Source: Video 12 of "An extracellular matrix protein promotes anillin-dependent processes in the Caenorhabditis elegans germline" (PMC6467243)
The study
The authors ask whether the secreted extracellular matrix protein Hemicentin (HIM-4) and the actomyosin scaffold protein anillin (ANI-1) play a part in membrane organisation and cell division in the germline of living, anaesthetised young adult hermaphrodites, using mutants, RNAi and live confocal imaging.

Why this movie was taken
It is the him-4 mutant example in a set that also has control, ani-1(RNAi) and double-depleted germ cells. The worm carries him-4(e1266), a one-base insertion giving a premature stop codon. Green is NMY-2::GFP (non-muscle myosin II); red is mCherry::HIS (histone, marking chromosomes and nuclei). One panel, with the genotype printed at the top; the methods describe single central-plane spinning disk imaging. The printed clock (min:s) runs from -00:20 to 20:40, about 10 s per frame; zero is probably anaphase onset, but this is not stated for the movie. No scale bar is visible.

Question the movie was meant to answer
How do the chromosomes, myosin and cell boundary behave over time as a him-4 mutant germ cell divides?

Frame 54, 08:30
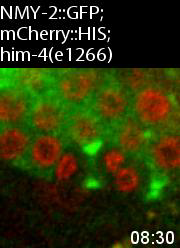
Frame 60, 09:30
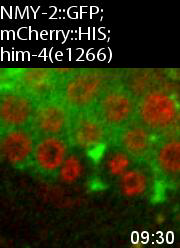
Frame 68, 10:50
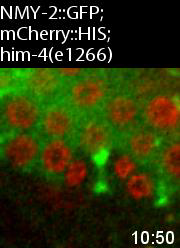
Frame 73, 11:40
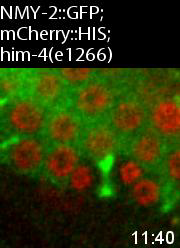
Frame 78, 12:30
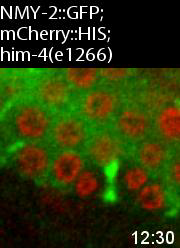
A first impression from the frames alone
The bar may be a ring arc seen edge-on that swept into the plane, not a closed ring. Seen: a faint strand links the foci by 08:30 while they are still far apart. It brightens and fills until a long even bar forms at 14:10, with little loss of overall length, and the bar then shortens by about a fifth. A ring closing evenly around its centre should shrink toward a small spot before its two sides merge. Inference: if closure is eccentric in depth, the arc on one side would sweep into the optical section and look like a bar as long as the ring is wide. The apparent joining would then mark when the arc crosses the plane, the later shortening would be true constriction, and an opening could remain above or below the plane at 20:40. This would also bias timing comparisons with the control.

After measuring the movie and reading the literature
Myosin bar could be ring arc or disc
As a worm germ cell pinches in two, its two myosin spots become joined by a long bar, and one optical slice cannot tell whether that bar is a filled-in ring or one side of a still-open ring crossing the slice; the control cell shows a similar bar.

What decides the question, an end-on z-stack, does not exist here: depth was testable at 0 of 5 division sites. So the reader's arc-sweep idea can be neither confirmed nor refuted.

In this him-4 germ cell two myosin spots mark where the division ring crosses the optical section. A faint strand joins them while they are far apart, and it fills into a long bar. The pixels support this with corrections. The strand signal is -9 (nothing) in frames 1-20, 25 by frames 50-58, and 193 by frames 85-92. Outer length falls from 57 px to 45 when the strand is clear, 37 when the bar is full, and 30 at the end: 17% lost during fill-in, 21% later. The late bar looks even partly because it is clipped, 33% of core pixels at frame 85 and 78% at frame 127.

The bar appears at 5 of 5 sites in the four NMY-2 movies, four of them measured, one by eye. In the one control cell the gap fills at frame 35 with outer length 33 px, against 40.5 px at frame 19. In ani-1(RNAi) it fills near frame 84 at 39.5 px, though the strand appears later; a neighbouring probable division gives a bar of about 60 px. The double-depleted cell ends with a bar. Fig 5A prints bars in all five conditions.

I compared two simple pictures. A thick ring whose hole shuts matches the V-shaped kymograph. A thin ring lying ever farther from the plane had lower residuals in 16 of 16 fits, which goes against my preference, but it needs almost no constriction before joining. Clipping was not modelled and thickness was fixed, so the test is weak. The bar's persistence for over 6 min without a large fall in clipped signal suits a compact disc or septum, or an arc that happens to stop there. Daughter nuclei remain in section, so focus drift is unlikely.

The idea has precedent: vulval cells close rings off-centre in three-dimensional imaging, and a review says germ cell furrows appear to close towards the rachis. The source paper marked furrow tips by hand in single central planes. Late timing could therefore carry geometric uncertainty, but there is no evidence of genotype bias, and the 10% endpoint precedes joining.

I put a filled disc or trailing partition at 45% and an eccentric arc at 35%. Whether an opening remains at 20:40 is unknown. What is seen is strand, closure and bar; depth and cause are untested.

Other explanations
1. Eccentric closure in depth, an arc crossing the section (the reader's idea; about 35%). For: lower residual in 16 of 16 fits (e.g. rms 20.4 vs 24.0 at frame 57, 9.5 vs 12.2 at frame 85); the second V13 bar is about 60 px when it fills and still 51 px at the end; non-concentric closure is documented in vulval cells and proposed for germ cells. Against: its fit needs radius nearly constant at about 28-34 px up to joining (25-30 px with the thicker section) while the offset grows from about 10 to 25-29 px, so almost no constriction before joining; the arc must then stop in the plane for over 6 min. Ring thickness was fixed at 6 px and clipping was not modelled, so this is not decisive. 
2. Focus drift towards the ring's edge (about 5%). Against: both daughter nuclei stay in plane and signal rises. 
3. Out-of-focus haze from ring parts above and below (about 10% as main cause; plausible for the faint strand). It cannot easily give a bar as bright as the foci. 
4. Remaining 5%: tilt or unresolved geometry. 
5. Display clipping: real for late evenness, not the cause of strand or gap closure. 
6. him-4-specific geometry: not supported, since the control cell does the same.

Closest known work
Nearest opened: PMC4203819 (passages): C. elegans vulval precursor cells imaged through their thickness close rings non-concentrically towards the apical side; anillin needed for speed, not asymmetry; somatic gonad cells close more concentrically. Same idea, different cells, real 3D data. 
PMC9669650 (opened): review saying germ cell furrow or ring appears to close towards the rachis, citing Seidel 2018 and Bauer 2021 (neither opened). Direct germline precedent; the passages read do not discuss a central-plane bar. 
PMC10709429 and PMC12013513 (abstracts only): asymmetric closure and anillin in embryos. 
PMC6467243: source, opened. 
Left as new: only the measured strand-to-bar fill-in in these movies, and the caution that joining in one plane need not mean closure.

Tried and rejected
Him-4 specificity not supported (1 control cell). Focus drift as main cause rejected. Annulus versus offset ring by profile fitting: inconclusive, mildly against my preferred reading. Red registration not accurate enough to follow the ring. Two-spot tracking collapses after merging, so bar tracking was used. V14 late lengths not used. V10 membrane channel too unclear. No physical scale used: no scale bar in the movie.

